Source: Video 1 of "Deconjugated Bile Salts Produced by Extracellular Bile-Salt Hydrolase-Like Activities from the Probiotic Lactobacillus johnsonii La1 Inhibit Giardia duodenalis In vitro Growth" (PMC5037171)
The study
The authors grow trophozoites (the active, replicating form) of the intestinal parasite Giardia duodenalis in culture and test whether, and how, culture supernatant from the probiotic bacterium Lactobacillus johnsonii La1 affects them, including the part played by bile in the medium.

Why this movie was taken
It shows the condition without bacterial supernatant, for comparison with a second movie in which supernatant was added. Trophozoites had been incubated for 24 h in Keister's medium (KM) at pH 6 with 0.6 g/L "bile salts" (caption wording; the methods give 0.6 g/L bovine bile). In the study, cells are scored by body shape and by whether their flagella move. Single panel, transmitted light, apparently no stain or fluorescent marker; the grey-green tint is not a signal. Strain for this movie (WB or HP1), optics, frame interval, duration and scale are not stated; no clock or scale bar is visible. The file has 578 frames.

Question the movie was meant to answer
What are the shape and motility of trophozoites after 24 h in this medium?

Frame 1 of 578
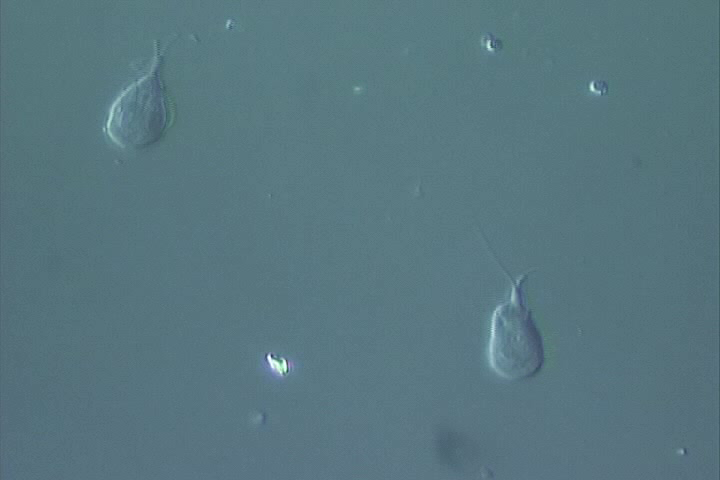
These are two *Giardia* trophozoites, each a flattened, pear-shaped cell with a broad anterior end and a tapering tail. From other work, a microtubule cytoskeleton holds this shape. A ventral disc in the anterior half grips the gut lining, or glass in culture, and four pairs of flagella (anterior, ventral, posteriolateral and caudal) drive swimming, steering and attachment. A cell that loses its shape or its beat would probably struggle to hold its place in the intestine.

The experiment asks whether bile-containing medium alone, without bacterial supernatant, leaves these functions intact. Bile matters because lactobacilli can carry hydrolases that deconjugate bile salts, and the freed bile acids can be toxic. With no supernatant added here, bile salts should remain largely in their supplied form.

After 24 h, both cells keep the teardrop outline, with no rounding, swelling or blebbing. Thin flagella extend from their tails; in the cell shown close up, one long flagellum and a shorter one diverge from the tail tip, so the posterior structures are preserved. Disc and nuclei are not clearly resolved. Comb-like edges along the flanks hint at movement between video fields, but a single frame cannot establish beating or attachment.

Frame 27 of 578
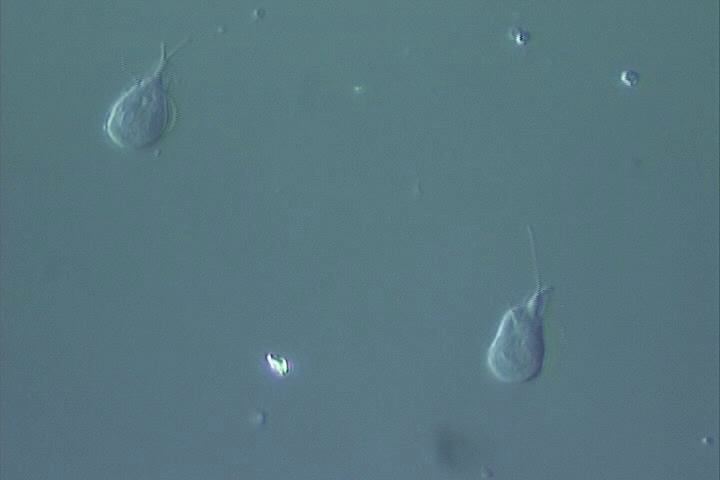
Both trophozoites are motile but not travelling. Their bodies stay at one place while nearby free particles drift steadily past, so the cells are held, most likely by the ventral disc, though simple sticking to the glass cannot be excluded. The cell with the long tail flagellum is not still: its body turns by about 15° on the spot, carrying the tail toward the drift, while the other turns only a few degrees.

The clearest activity is at the turning cell's tail. Two flagella first splay widely from the tip, then the long one swings toward the body's long axis, becomes nearly upright and leans slightly back. A steady current could push a limp flagellum downstream, but not back against the drift, so this motion is probably active. In other work, dynein slides axonemal microtubules to bend *Giardia* flagella, and the caudal complex flexes the tail. The second cell's tail flagella also change position. A thin arc along its flank bulges out and flattens again with comb-like edges, probably a fast-moving flagellum or the flexible ventrolateral flange (PMC9089883).

Body outlines stay pear-shaped, so bile medium alone has not abolished motility in these two cells.

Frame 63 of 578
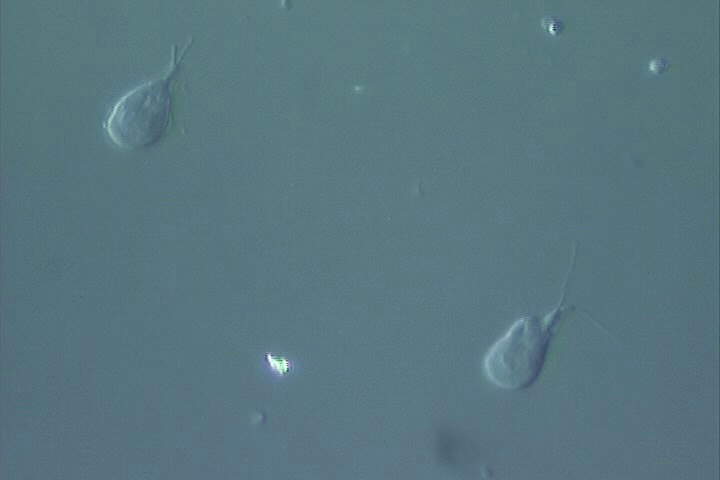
Both trophozoites keep their place while their rear ends swing round. The cell with the long tail flagellum turns by about 24°, and its front rim swings the opposite way about half as far as its tail. The pivot therefore lies behind the front rim, about a third of the way back along the body, where the ventral disc sits. That fits a grip by the disc, though any tether at that point would do the same. The other cell's tail tilts the same way, but by only about half as much.

The turn itself is weak evidence of motility, because both tails swing the way free particles drift, so the current may be pushing them. Active flexion by the caudal complex could contribute. Better evidence is the long flagellum, which leans with the drift, reverses against it, stands upright, leans back once more and then swings downstream again, probably through dynein-driven bending. A second, fainter flagellum extends from the same tail to the opposite side, having probably moved into focus.

Both bodies remain pear-shaped, without swelling or blebs.

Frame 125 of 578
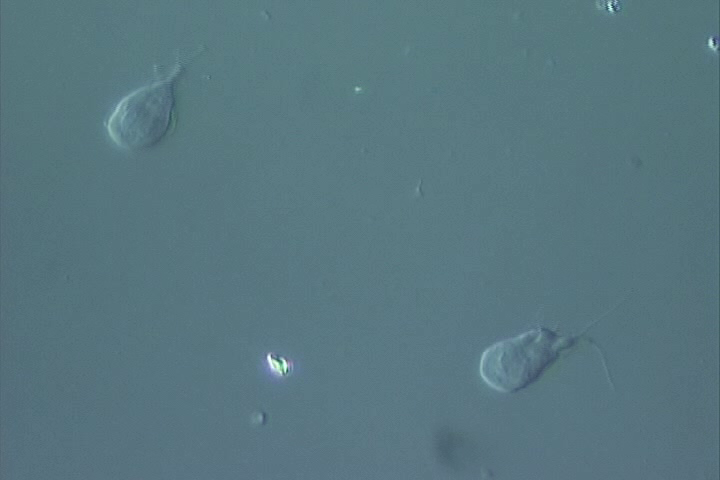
The trophozoite with the long tail flagellum keeps turning about its disc region until its tail points almost along the particle drift, within about 10°. The turn also slows as the cell lines up. Both fit a weathervane, a cell tethered in its anterior half and swung round by the current, though caudal flexion could still help. The other trophozoite turns only slightly and holds its body about 20° off the same drift, so it may be gripping more firmly or over a broader contact.

The flagella are better evidence of motility. On the turned cell, the upright flagellum leans over, fades from view, then reappears lower, while the fainter one sharpens into an arc bent across the flow. A limp filament should trail downstream, so this one is stiff or actively bent. Beside the other cell's tail base a striped filament stands out, vanishes and returns about once every five frames. A rhythm this regular is what a beating flagellum would give, probably a posteriolateral one, and it could be faster still if the video undersamples it. Its tail flagella also change spacing with comb-like edges.

Neither trophozoite rounds up or blebs.

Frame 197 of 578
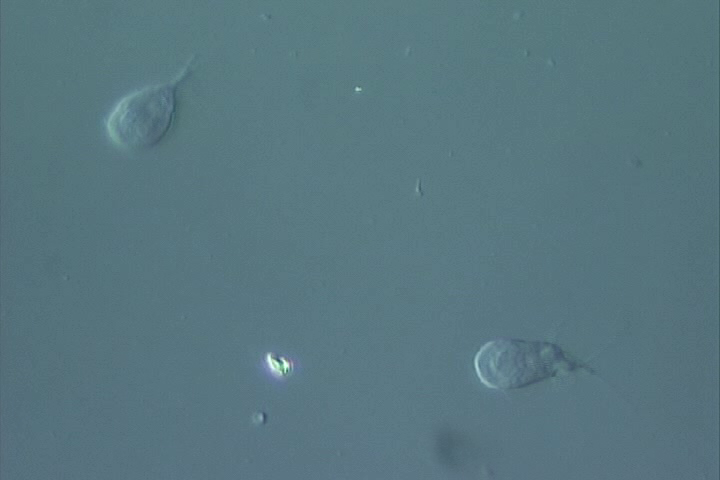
The trophozoite with the long tail flagellum keeps pivoting about its disc region, and its body axis now swings about 10° past the direction of the free particles, which still drift at about the same pace. Current alone should carry a tethered cell only to alignment, so this weakens my earlier weathervane reading. Flagellar thrust or caudal flexion probably contributes, although flow near the cell may differ.

The same cell's arched flagellum straightens briefly, arches across the flow again while its tip shifts back and forth, then straightens into a faint trailing line by the end. Its straighter partner fades early and reappears faintly later, probably crossing the plane of focus. Comb-like striping now crosses the rear half of the body, where the ventral flagella lie, so something there is moving fast, most likely those flagella beating.

The other trophozoite keeps its position and turns only slightly. It blurs as the focus changes, so its two tail flagella appearing as one need not mean that they closed together. The regular striping beside its tail base continues at about one cycle in five frames. Neither cell rounds up or blebs, so shape and flagellar movement still persist in bile medium without supernatant.

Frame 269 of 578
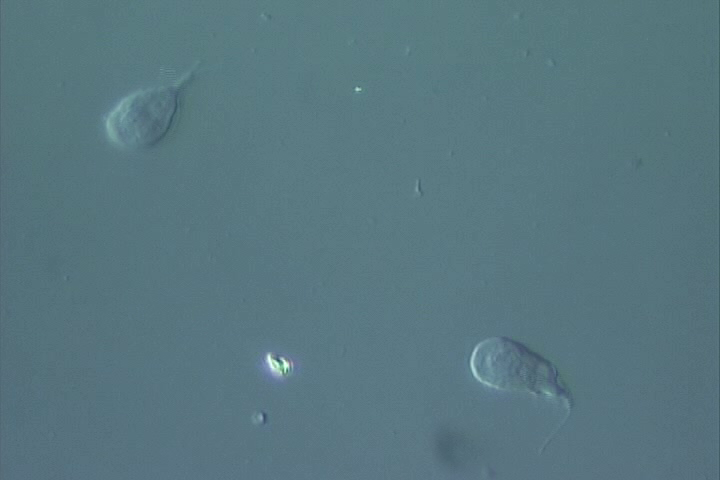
The trophozoite with the long tail flagellum is still turning about its disc region, and active movement now explains this better than the current does. Its body axis swings another 25° the same way, ending well past the drift direction, while a few faint free particles keep drifting as before and the stationary ones are probably stuck to the glass. A current that should pull the tail back toward alignment does not stop it. Its narrow tail also bends further than the body, as expected if the caudal complex flexes it.

The long tail flagellum bends repeatedly rather than once. It hooks ahead of the turning tail early on, straightens slowly into a trailing line with comb-like edges, then sweeps sideways and hooks again, ending curved back toward the cell's front. A limp filament should lag behind the turn, so leading it twice fits dynein-driven bending.

The other trophozoite keeps its position and nearly its angle while its tail flagella shift slightly. The striped patch beside its tail returns at the same place and rhythm as before, so it is a beating flagellum rather than passing debris. Both cells remain pear-shaped.

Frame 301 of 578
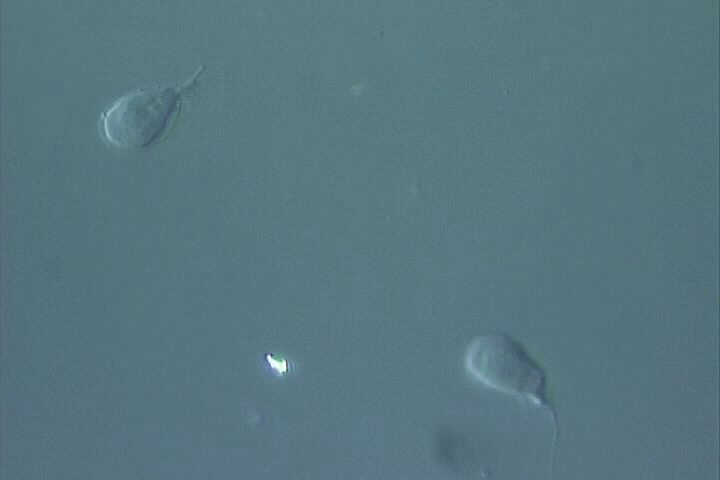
The turning trophozoite finishes one flagellar bend and begins another, while its rear keeps pivoting in the same direction by about 12°. The hooked tail flagellum first unbends and swings back against the turn, then trails from the tail as a nearly straight line, probably through a reversal of dynein-driven bending, although elastic recoil or drag could straighten it too. By the end its outer part curves again with comb-like edges, so it is still moving, and similar edges around the tail base earlier suggest that neighbouring flagella are beating.

A focus shift blurs this cell and many stationary particles together while sharpening the other trophozoite, so the other cell probably lies at a different height. The particles that fade without moving are probably stuck to the glass; a faint free particle still drifts by. The other cell's fringed flank and tail edges fit continuing flagellar beating, and its crisp front rim may be the disc margin or flange. Both cells remain pear-shaped.

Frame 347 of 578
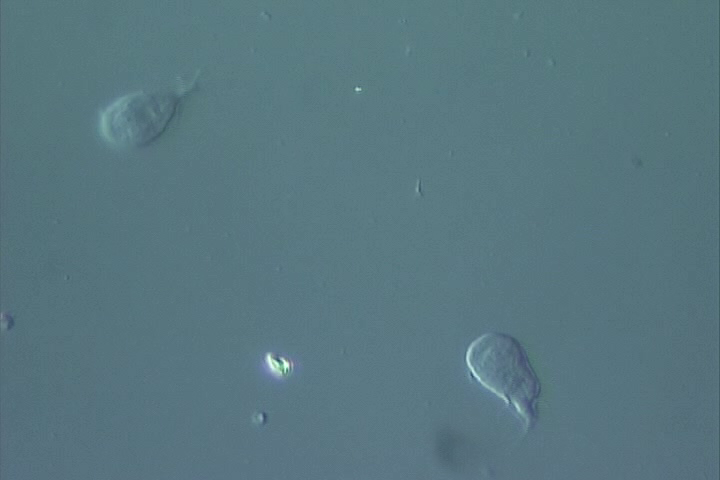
The trophozoite with the long tail flagellum is still pivoting about its disc region, and its rear swings another 20° in the same direction while the body stays pear-shaped. The tail flagellum keeps cycling. It curves toward the side the tail is moving to, straightens, then curves again with comb-like edges on the tail and flagellum, so both were moving fast. It then appears as a short hook with a faint extension, its outer part probably out of focus. Repeated bending ahead of the turn again favours dynein-driven motion over passive trailing.

As focus returns, this cell sharpens together with stationary particles that reappear in place, so it probably sits near the surface they are stuck to. Small projections on its flanks may be flagellar exit points or flange edges. The other trophozoite blurs as they sharpen, so my earlier idea that it grips more firmly is less secure: it may be tilted or held at another height. Stripes still appear beside its tail base, so at least one flagellum there keeps beating.

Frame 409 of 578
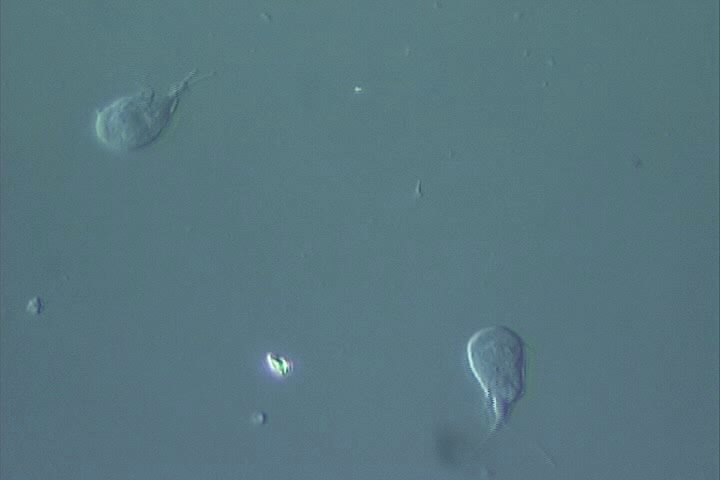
The trophozoite that has been pivoting keeps swinging its rear the same way about its disc region, by another 30°, and this stretch gives the best evidence yet that it turns actively. A free particle still drifts steadily across the far side of the field, so flow has not stopped there, yet the tail passes the point where it lies square across the drift and ends slightly against it. Flow beside the cell could differ, but flagellar thrust or caudal flexion is the likelier cause.

Comb-like edges come and go at its tail base, fitting intermittent fast beating of the posterior flagella there. The short hook becomes a curved trailing line, then a second flagellum shows on the opposite side of the tail, either splaying outward or entering focus, so that the two briefly form a V.

The other trophozoite shifts forward slightly and looks broader, probably through tilt or focus. A filament flicks out from its rear flank and is gone a few frames later, its tail flagella separate with striped edges, and a fine flank filament appears, so it remains motile too. Neither cell blebs or loses its tapered tail.

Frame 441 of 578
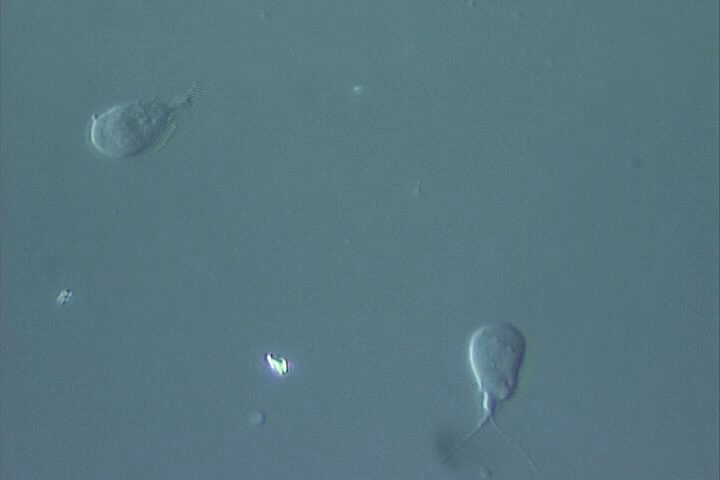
The pivoting trophozoite keeps turning at an unchanged rate, about 15° more in the same direction, while its front rim swings the opposite way about a point in its anterior half. A free particle keeps drifting at a steady pace the other way, and the tail now moves further against it without slowing, which again favours an active contribution.

Its tail flagella, one seen as a short hook and the other as a long faint line, open into a clear wide V with one flagellum on each side of the narrow tail. Stuck particles fade over the same period, so a focus shift may reveal their outer lengths, and not all of the spreading need be movement.

The other trophozoite now slips, moving forward and sideways by about a tenth of its body length while its tail tilts toward the drift. The step runs partly upstream, so current alone does not explain it. Its two tail flagella go from distinct lines to comb-like streaks, and a curved line along its flank, probably a posteriolateral or ventral flagellum or the flange edge, also becomes striped. These structures are moving fast, probably through beating. Both cells keep a pear-shaped body and tapered tail.

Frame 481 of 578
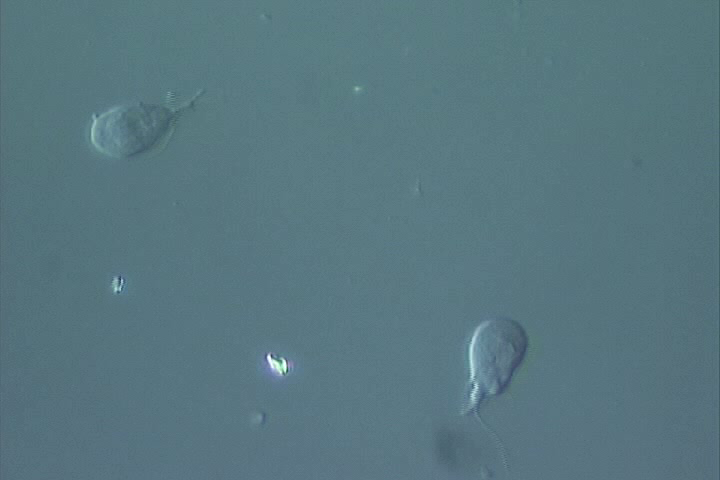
The pivoting trophozoite keeps turning about its anterior half, by another 17°, and its narrow tail now bends clearly to the upstream side. Free particles keep drifting steadily the other way, so flow alone is unlikely to push the tail there. Caudal flexion, flagellar thrust or both are more likely.

The wide V of tail flagella closes as this happens. The downstream flagellum curves and swings inward against the drift, which fits dynein-driven bending, though the tail's movement may also drag it along. The upstream one shortens to a stub, probably by bending or leaving focus. Strong comb-like edges at the tail base by the end show that this region is moving fast.

The other trophozoite hardly moves after its step, and its tail tilts only slightly further toward the drift. The striped patch of the beating flagellum beside its tail base comes and goes, and its flank filament also fades and returns. Both cells remain pear-shaped and motile, without swimming away.

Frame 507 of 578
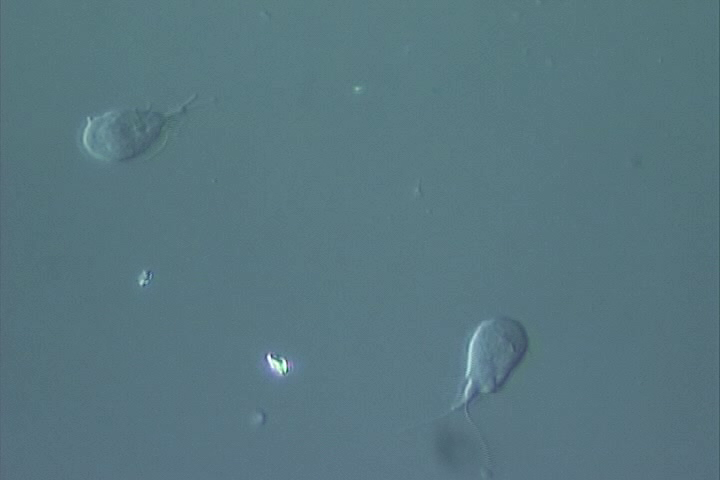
The trophozoite that slipped earlier creeps forward again, broad end first, by nearly a tenth of its body length. Stuck particles stay still and a free particle drifts the opposite way, so the cell is advancing against the flow, probably by flagellar thrust. Two short steps separated by a pause suggest that its disc grips loosely or lets the cell skim the surface; in other work, skimming trophozoites keep the disc edge and flange close to the substrate (PMC3150270).

Its posterior flagella fit that thrust. A striped filament beside the tail base splays and fades, another striped segment appears across the tail, and the arc along the opposite flank disappears and returns. The filaments are probably posteriolateral or ventral flagella.

The pivoting trophozoite stays tethered and turns only slightly. One tail flagellum swings inward, flicks back out, then inward again, reversals that a steady current would not produce. The stub on the other side becomes a long, faint filament, by unbending or returning to focus. Both cells remain pear-shaped.

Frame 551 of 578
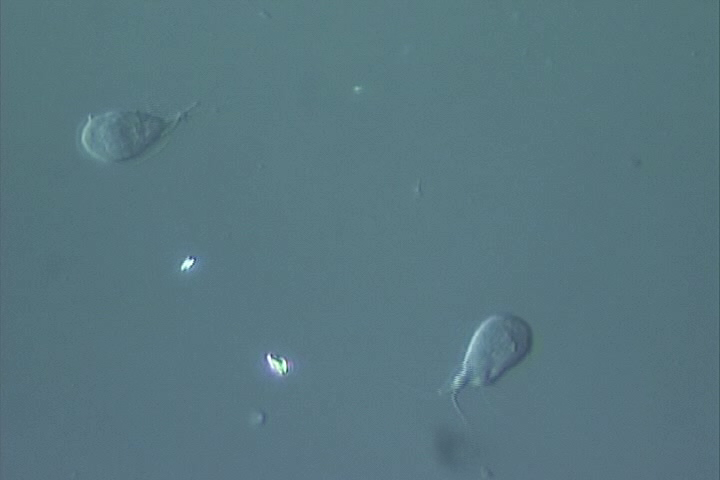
The trophozoite that crept upstream has nearly stopped, yet its flagella keep moving. Striped patches come and go beside its tail base and the flank arc fades and returns, while the body barely advances. Its creep was therefore a brief bout, and beating alone does not produce travel. Disc grip or drag probably balances the thrust.

The other trophozoite swings its rear about 17° further upstream, although a tumbling free particle keeps drifting steadily the opposite way. The faint flagellum on the leading side of its tail sweeps ahead of the turn, while the long one draws inward and then looks much shorter, curved or out of focus. Strong comb-like edges across the tail at the end show the whole tail moving fast, as caudal flexion would do. A thin filament also flicks out briefly beside the front flank on the upstream side, possibly an anterior flagellum. The front rim moves downstream by about half as much as the tail moves upstream, as expected when the cell rotates about its disc region rather than its front edge.

Both cells remain pear-shaped, without rounding or blebs.

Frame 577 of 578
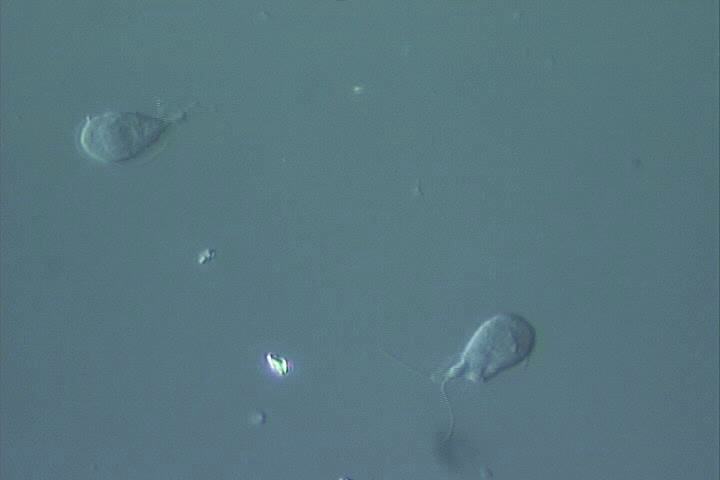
Both trophozoites end the movie pear-shaped and still beating, one turning in place and the other held still. In the turning cell, the long tail flagellum lengthens and swings from the downstream side to the upstream side, then curves and starts back. This reversal against the steady particle drift fits dynein-driven bending. A faint filament on the leading side points further ahead as the rear edges round, while the front counter-swings slightly downstream about the disc region. A fine projection shows on its front flank, possibly an anterior flagellum.

The other body stays put, yet a striped filament stands out beside its tail base, disappears and reappears at the end, as repeated flagellar beating would look.

In these two cells, 24 h in bile medium without supernatant has left shape and flagellar movement intact. That fits the idea that bile needs bacterial modification to become toxic, but testing it requires the supernatant movie and population counts.

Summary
*Giardia* trophozoites combine a rigid microtubule body, a gripping ventral disc and, in other work, dynein-driven flagella. Here two cells stay pear-shaped and move their flagella without swimming away. No clock or frame interval is given, so times are frame numbers.

One trophozoite turns throughout, always the same way, by roughly 240°. Free particles drift in an unchanged direction all along. Its body axis lines up with that drift near frame 150, lies square across it near 390 and points within about 20° of upstream by 577. The turn is slowest near alignment but speeds up again beyond it, so current alone cannot easily explain it. The front rim swings opposite to the tail, about half as far, which puts the pivot about a third of the way back from the front, where the disc sits.

The other trophozoite turns by about 50°, mostly early, and ends roughly along the drift, so its turn may be passive. It also advances, mainly after frame 300, by about a quarter of its body length, with two short steps around 424–440 and 482–512, probably by flagellar thrust.

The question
The movie answers clearly for these two trophozoites, and partly for the culture. Shape is normal: both keep a broad front and tapered tail, without rounding or blebs, from frame 1 to 577. In other work too, bovine bile alone at 0.6 g/L left trophozoites pear-shaped (PMC5810305). Flagella move in both. In the turning cell, tail flagella reverse against the drift (27, 507, 577) and hook ahead of the turn repeatedly (212, 265, 313). In the other, a flagellum beside the tail base moves in a regular rhythm of about one cycle per five frames between about 70 and 370. That is a minimum, because video may undersample faster beating, and it cannot be given in hertz.

The companion movie with supernatant looks very different: a small clump of misshapen, lobed cells whose flagella are visible but stay motionless, although particles drift past. Drift alone therefore does not make flagella move as they do here. Two cells against one clump still cannot give the proportion motile, disc attachment is inferred, and without a bile-free movie neither shows whether bile slows movement or must be modified by bacteria to become toxic.

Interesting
First, the turning cell's narrow tail stays bent toward the leading side of the turn at 347, 481 and 577. Sustained caudal flexion may act as a rudder, or the bend may simply accompany flagellar thrust. I am moderately confident in the bend, but not in its role. High-speed imaging with tracked tail angle, with and without disrupted caudal flexion, would test it.

Second, that cell pivots within its anterior half, and the pivot itself creeps only slowly. The disc may grip loosely enough to rotate, although a local sticky point would look similar. Confidence is moderate. Interference reflection or TIRF imaging of a labelled disc, in still medium and under controlled flow, would show the contact.

Third, the other cell's flagella keep beating when its body hardly advances. Grip, drag or poorly coordinated beating could uncouple beating from travel, so scoring flagellar movement alone may overestimate swimming. Confidence is low to moderate from one cell. Pairing beat measurements with displacement across many attached and free cells would test this.

